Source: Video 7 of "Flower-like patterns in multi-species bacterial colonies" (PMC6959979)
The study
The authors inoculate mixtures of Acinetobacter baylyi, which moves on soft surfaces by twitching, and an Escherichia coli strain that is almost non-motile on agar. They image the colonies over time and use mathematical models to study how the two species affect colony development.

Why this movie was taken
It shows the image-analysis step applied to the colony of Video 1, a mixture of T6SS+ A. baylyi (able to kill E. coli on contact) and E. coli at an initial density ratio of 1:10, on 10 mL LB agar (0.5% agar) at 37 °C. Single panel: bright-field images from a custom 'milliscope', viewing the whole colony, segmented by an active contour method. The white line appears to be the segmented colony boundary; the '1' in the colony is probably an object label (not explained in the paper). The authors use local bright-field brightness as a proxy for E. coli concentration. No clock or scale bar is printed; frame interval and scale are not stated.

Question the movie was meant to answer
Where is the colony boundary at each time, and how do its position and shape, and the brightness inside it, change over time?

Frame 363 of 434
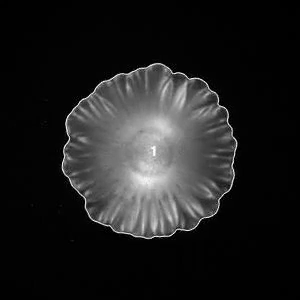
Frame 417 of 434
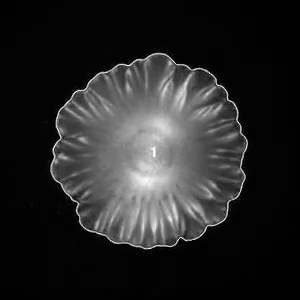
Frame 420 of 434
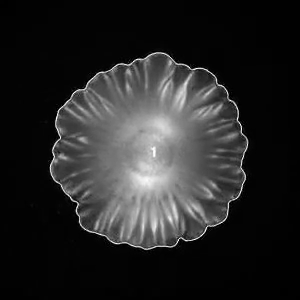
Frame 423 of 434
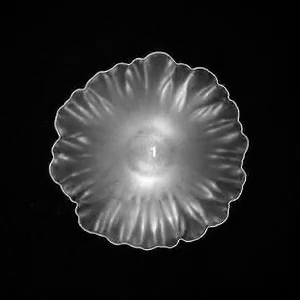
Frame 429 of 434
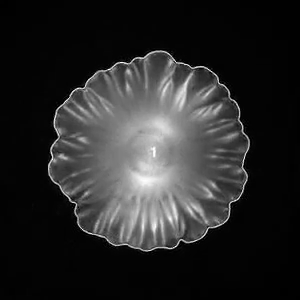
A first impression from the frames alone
A notch outlives the bright cluster that seemed to cause it. Seen: the bright spot at the left notch stops moving and the front passes beyond it, and a second rim spot later brightens and is left behind too. The indentation nevertheless persists through frame 432. Established: a front that expands at uniform normal speed after passing a local obstacle forms a kink that gradually heals. Inference: either a thin, barely visible line of E. coli keeps loading the notch, or the front keeps a geometric memory of an earlier delay. Two successive spots near one notch could also mean that slow cells build up and are shed repeatedly. If so, current notch depth would not report current E. coli load, which matters for any analysis relating boundary shape to brightness.

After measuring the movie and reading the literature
Colony notch deepens after its bright spot detaches
In one mixed bacterial colony, a dent in the edge kept deepening for hours after the bright clump behind it had been left behind and its tip had turned dim, so the edge there was still being slowed by something that ordinary brightness did not show; what that is was not tested in this colony.

What is missing comes first: E. coli was not imaged over time in this colony, so what slows the notch was not tested. Everything measured about brightness concerns one colony, and the dim tip concerns one notch.

As the two-species colony spreads, its edge folds into petals and notches. The first reader saw a left notch outlive its bright cluster. That holds, and the notch also deepens. In Video 1, the same colony without the drawn outline, the cluster stops and the edge moves on. Brightness behind the tip falls from 1.4 to 0.74 times the rim while depth rises from 8.7 to 13.3 pixels. The second bright spot belongs to a neighbouring notch; further beads on the first notch come after Video 7 ends.

Does the edge merely remember an old delay? A front with uniform speed would heal the notch to 6.3 pixels. A front in which petals keep their own measured speeds, but the notch gets no drag of its own, holds it at 8.0 from a start of 8.3. The real notch reached 13.0. All 15 notches chosen at the start deepened beyond both predictions when 6 to 10 degrees either side were masked, and a control run with all measured speeds matched to 0.09 pixels. With 4 degrees masked, 13 of 15 exceeded it, often by little. So persistence alone could be memory plus petal speeds, but deepening needs continued slowing in or beside the notch.

The likeliest brake is E. coli in a thin seam and in the bright branches converging on the flanks. In Video 2 such a thread is continuous between bright nodes, at 7 of 7 positions on one axis, and the paper shows it with a dark centre. In Video 6 the apparently pure A. baylyi side has no notches or branches (by eye).

Several measurements go against reading this as visible load. Brightness hardly tracked normal speed in the left sector (r = -0.28, -0.05, -0.05). Final tip brightness did not predict deepening (r = -0.06). The Video 2 thread was not shown to reach the front. Drag of another kind remains possible.

Nor is the dim tip general: 1 of 15 notches ended below 0.9 of the rim. I could not reproduce the paper's brightness-speed correlation, so I make no claim about its proxy overall.

The paper already describes cusps, trailing branches, merging and E. coli drag. In the nearest other paper I opened, kinks behind obstacles heal. What remains is a small addition: one notch that is dim, freed of its clump, and still slowed. Fluorescence over time at that notch would decide.

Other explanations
(1) Uniform-speed front memory alone: about 2%. Predicts 6.3 px at A, seen 13.0; 0 of 15 notches fit.
(2) Memory plus petals of different speed, no special drag in the notch: about 8% for the deepening. It does hold A at its starting depth (8.0 vs 8.3 px), so mere persistence would not need a load, but it misses the deepening at 15 of 15 with +-6 to 10 deg masked. At +-4 deg masked the gap is small for many notches.
(3) Drag other than E. coli at the tip (groove, thin or dry edge, nutrients): about 20%. Not excluded; the weak brightness-speed and brightness-depth relations fit it as well as a hidden seam.
(4) An intrinsic load-and-shed cycle: not needed. Later beads on A lie where side branches meet, but only A was followed through repeats, so a cycle is not excluded.
(5) Artefact: about 5%. The effect is present without overlay and before the lamp change at Video 1 frame ~555; the same measure gave 1.4-1.6 when a spot was at the rim.

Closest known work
PMC6959979 (source, opened): same colony, cusps, trailing branches, E. coli drag and hitchhiking. Left as new: one notch deepening while its tip is dimmer than the rim, and a front-memory null that fails at 15 of 15 notches. PMC4690605 (opened by passages): constant-speed fronts past an obstacle make a long-lived kink that heals (indent ~1/d); same geometric question, but phage on a lawn, a fixed external obstacle, and healing rather than deepening. PMC8526172 (opening only): least-time fronts past obstacles. PMC13293705 (opening only): non-motile cells carried along a front; no notch dynamics seen.

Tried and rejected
Whole-rim decoupling of brightness and speed after 11.5 h: uninformative. My best r was about -0.3 and did not reproduce the paper's -0.67, and the outermost 0-3 px band was positive early (0.24 at 8.5 h), so later weak values prove nothing. 'Dim tips are general': rejected; median tip/rim stayed 1.09-1.15 from 10 h and 1 of 15 ended below 0.9. The first reader's 'two spots near one notch' within Video 7: rejected, the second is in notch B. Times beyond ~13.8 h in a check are clipped and unused. Front tracking near Video 1 frame 661 fails with the lighting. Video 2 ridge points beyond x ~850 are near the tracer's noise and unused.

